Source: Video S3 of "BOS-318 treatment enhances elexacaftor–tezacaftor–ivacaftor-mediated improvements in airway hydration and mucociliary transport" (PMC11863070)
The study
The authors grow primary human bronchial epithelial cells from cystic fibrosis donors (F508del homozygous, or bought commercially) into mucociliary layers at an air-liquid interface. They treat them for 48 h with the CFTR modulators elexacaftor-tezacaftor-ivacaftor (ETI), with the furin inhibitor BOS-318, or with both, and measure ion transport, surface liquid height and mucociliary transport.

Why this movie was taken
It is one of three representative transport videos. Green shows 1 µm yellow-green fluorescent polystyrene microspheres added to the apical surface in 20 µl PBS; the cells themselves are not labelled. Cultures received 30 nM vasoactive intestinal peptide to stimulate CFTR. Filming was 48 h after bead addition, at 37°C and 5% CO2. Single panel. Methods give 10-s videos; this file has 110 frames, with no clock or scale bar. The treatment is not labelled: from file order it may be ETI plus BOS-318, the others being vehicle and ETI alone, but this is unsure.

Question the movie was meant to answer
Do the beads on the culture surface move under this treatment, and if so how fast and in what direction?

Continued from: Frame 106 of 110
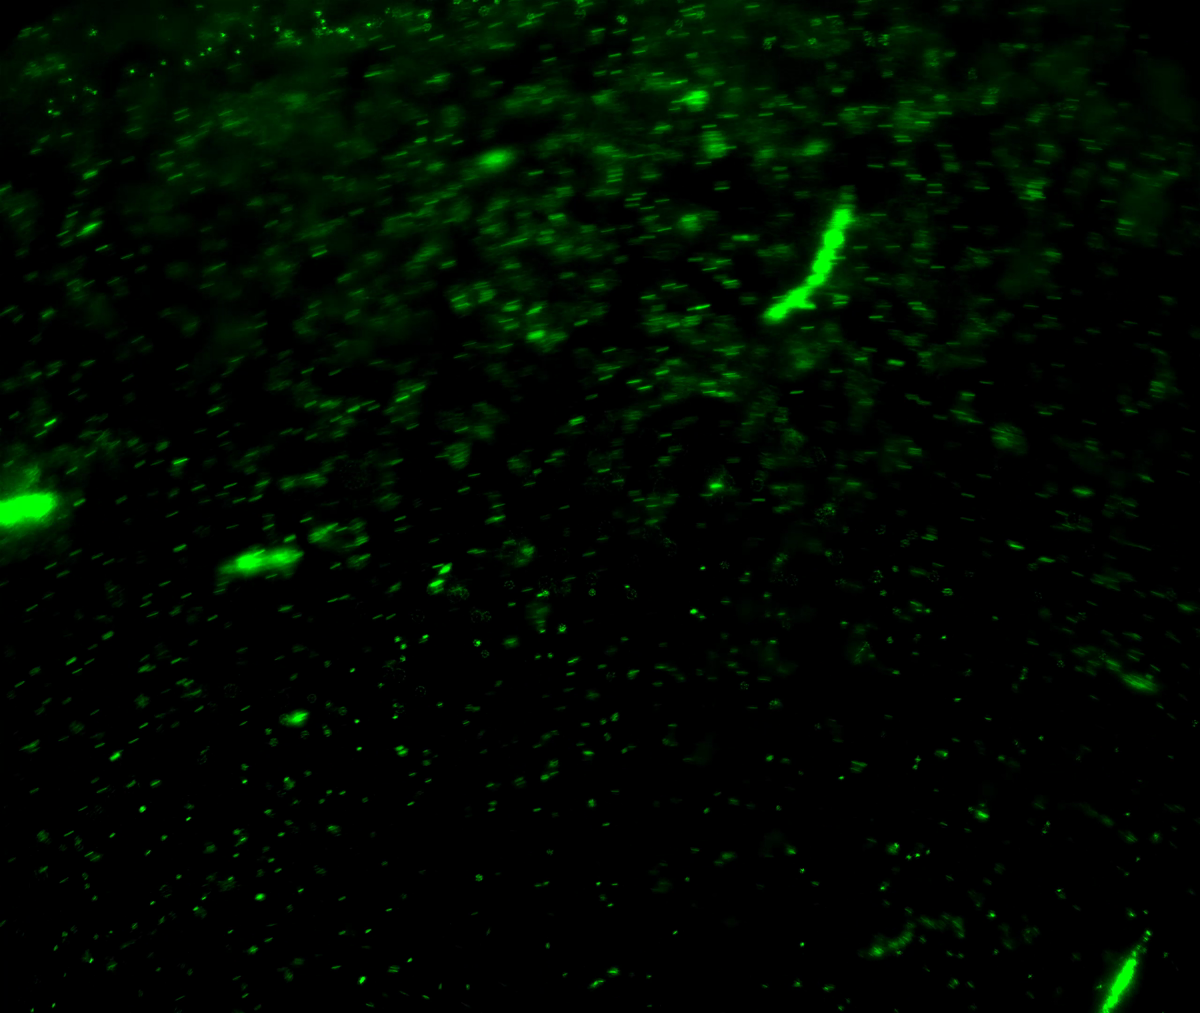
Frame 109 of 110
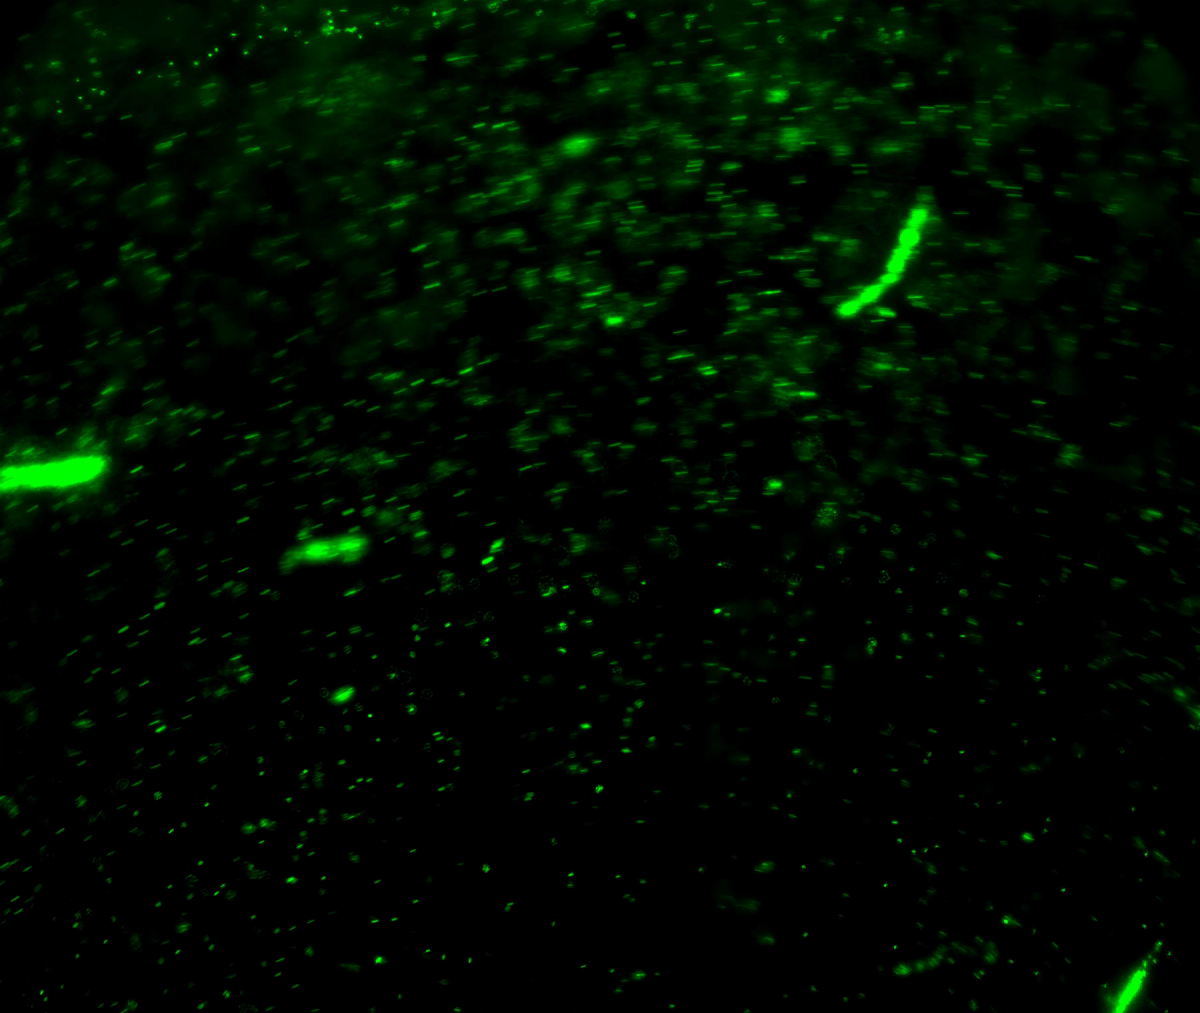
The cilia sustain even clockwise transport to almost the end of the recording. The small clump that had met the second strand now sits clear of its leading side, with a gap between them. It therefore passed over or under the gel, or stuck only briefly. The strand hardly turns or changes length, while a mid-band clump still travels slightly farther.

The bright aggregate entering upstream climbs steeply while its body lies nearly level, so it is carried at an angle to its own length. Even this bulky mucus advances in regular steps. The two-piece clump keeps its spacing, so there is no sign of continued loosening. A ring-like bead in the faster region hardly shifts, again fitting layers of different mobility.

The surface is thus clearly transportable, fast outward and slow near the swirl's pivot. Better hydration through CFTR and ENaC could explain this, but without confirmed treatment, comparison or scale, this movie cannot show it.

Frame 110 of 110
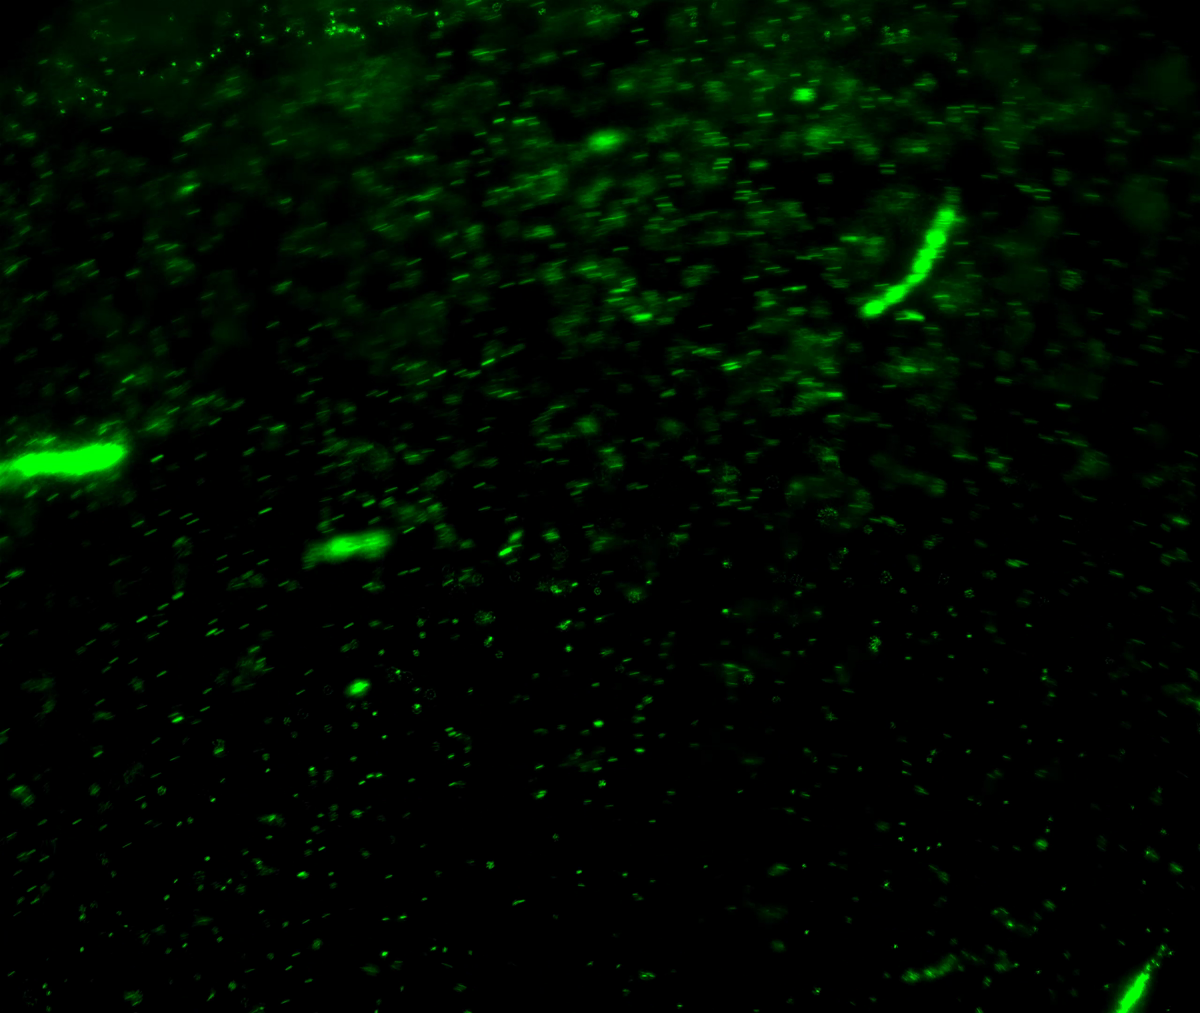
The cilia keep the surface liquid turning clockwise to the last frame. The second strand, the mid-band clumps just outside it and the loose aggregate upstream all take nearly equal steps, and the bulky mucus entering behind them almost keeps up. The last visible end of the first strand moves only about a fifth as far, which supports slow liquid near the pivot and a plateau in speed farther out. The small clump that passed the second strand now stays just ahead of its inner end, with little extra gain.

Sharp dots lined up at the outermost corner creep along the stream at about a tenth of its pace while blurred aggregates pass near them, so they are slow rather than stuck. In the mid band the reverse holds: slow beads are out-of-focus rings among sharper moving streaks, and nearer the pivot they are sharp dots again. One slow layer that is curved or tilted relative to the focus would give this pattern. It could lie at the cell surface, or in a film where the liquid meets the air; the movie cannot show which. Ciliary transport is sustained but not shared equally by all layers.

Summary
Ciliated airway cells drive a clockwise swirl of surface liquid, carrying beads and bead-laden mucus over an unlabelled epithelium. If the file lasts 10 s, one frame is about 0.09 s. Streaks show motion from frame 1, and transport never stops to frame 110, but the swirl is not constant. A middle band is fastest in frames 1–30, with slower liquid outside it. By about frame 40 much of the outer liquid has caught up, while loose beads on the band's inner side slow by about a quarter by frames 56–110. The first mucus strand slows from frames 1–17 to 35–70 by roughly half as it sinks toward the slow pivot, which lies outside the field; streaked beads near it slow with it, so it drifts with its local liquid. A compact clump keeps its pace throughout, outruns the loose beads beside it by about half from frame 39, and crosses a barely creeping bead around frames 44–49. Mobile mucus and some beads therefore probably occupy different depths. From frame 70 a second strand travels about three times as fast as the first, turning and bowing, and bulkier mucus follows by frame 106. CFTR-driven secretion and restrained ENaC absorption could hydrate such a surface, but neither is measured here.

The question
Yes, many beads move, continuously and along one curved path: rising as they enter, levelling off, then descending clockwise. The fastest mucus would cross the field in about 45–50 frames, or 4–5 s if the file lasts 10 s. The first strand begins at roughly two-thirds of that pace and falls to a third. Slow beads, at a third of the surrounding pace or less, are a second population: up to about frame 20 some slip backward, and from about frame 24 most drift outward across the main stream. In the paper's two companion videos, beads in the first stay in place, and beads in the second move in several small local swirls at about a fifth of this movie's fast pace. That would fit vehicle and ETI alone in file order, but none of the three is labelled and each shows one field. The movie answers direction and relative speed clearly; without a scale there is no absolute speed, and without confirmed treatment and replicates there is no treatment effect.

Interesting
1. Mucus may stretch in shear. The first strand straightens and becomes over a third longer by frame 35, most of it by frame 17, then holds. The second bends with little lengthening. Moderately sure of the apparent change, unsure of stretch versus tilt, since the strand also brightens. Fast volumetric imaging and microrheology would test it.

2. A slow layer moves in its own direction. Sharp beads cross the main stream outward, and ring-like beads creep along it at a few per cent of its speed, so few are truly fixed. They may lie near the cells, above patches of differently directed cilia, or in a film at the air surface; models of swirling mucus also predict weak cross-circulation [PMC4975472]. Sure of the motion, unsure of the height and cause. Confocal stacks with mucin and cilia labels, tracking beads at each depth, would separate these.

3. This swirl shears. In other bronchial cultures mucus in such swirls often turns at constant angular velocity, like a rigid body [PMC5799192]. Here speed rises steeply from the pivot, then levels off or falls, and an outer diffuse clump moves at about two-thirds of the pace of beads around it. Thinner, better-hydrated liquid or uneven ciliary drive could allow this. Sure of the pattern, unsure of cause. Mapping beat direction and frequency beneath bead tracks across whole wells, at several liquid depths, would test it.

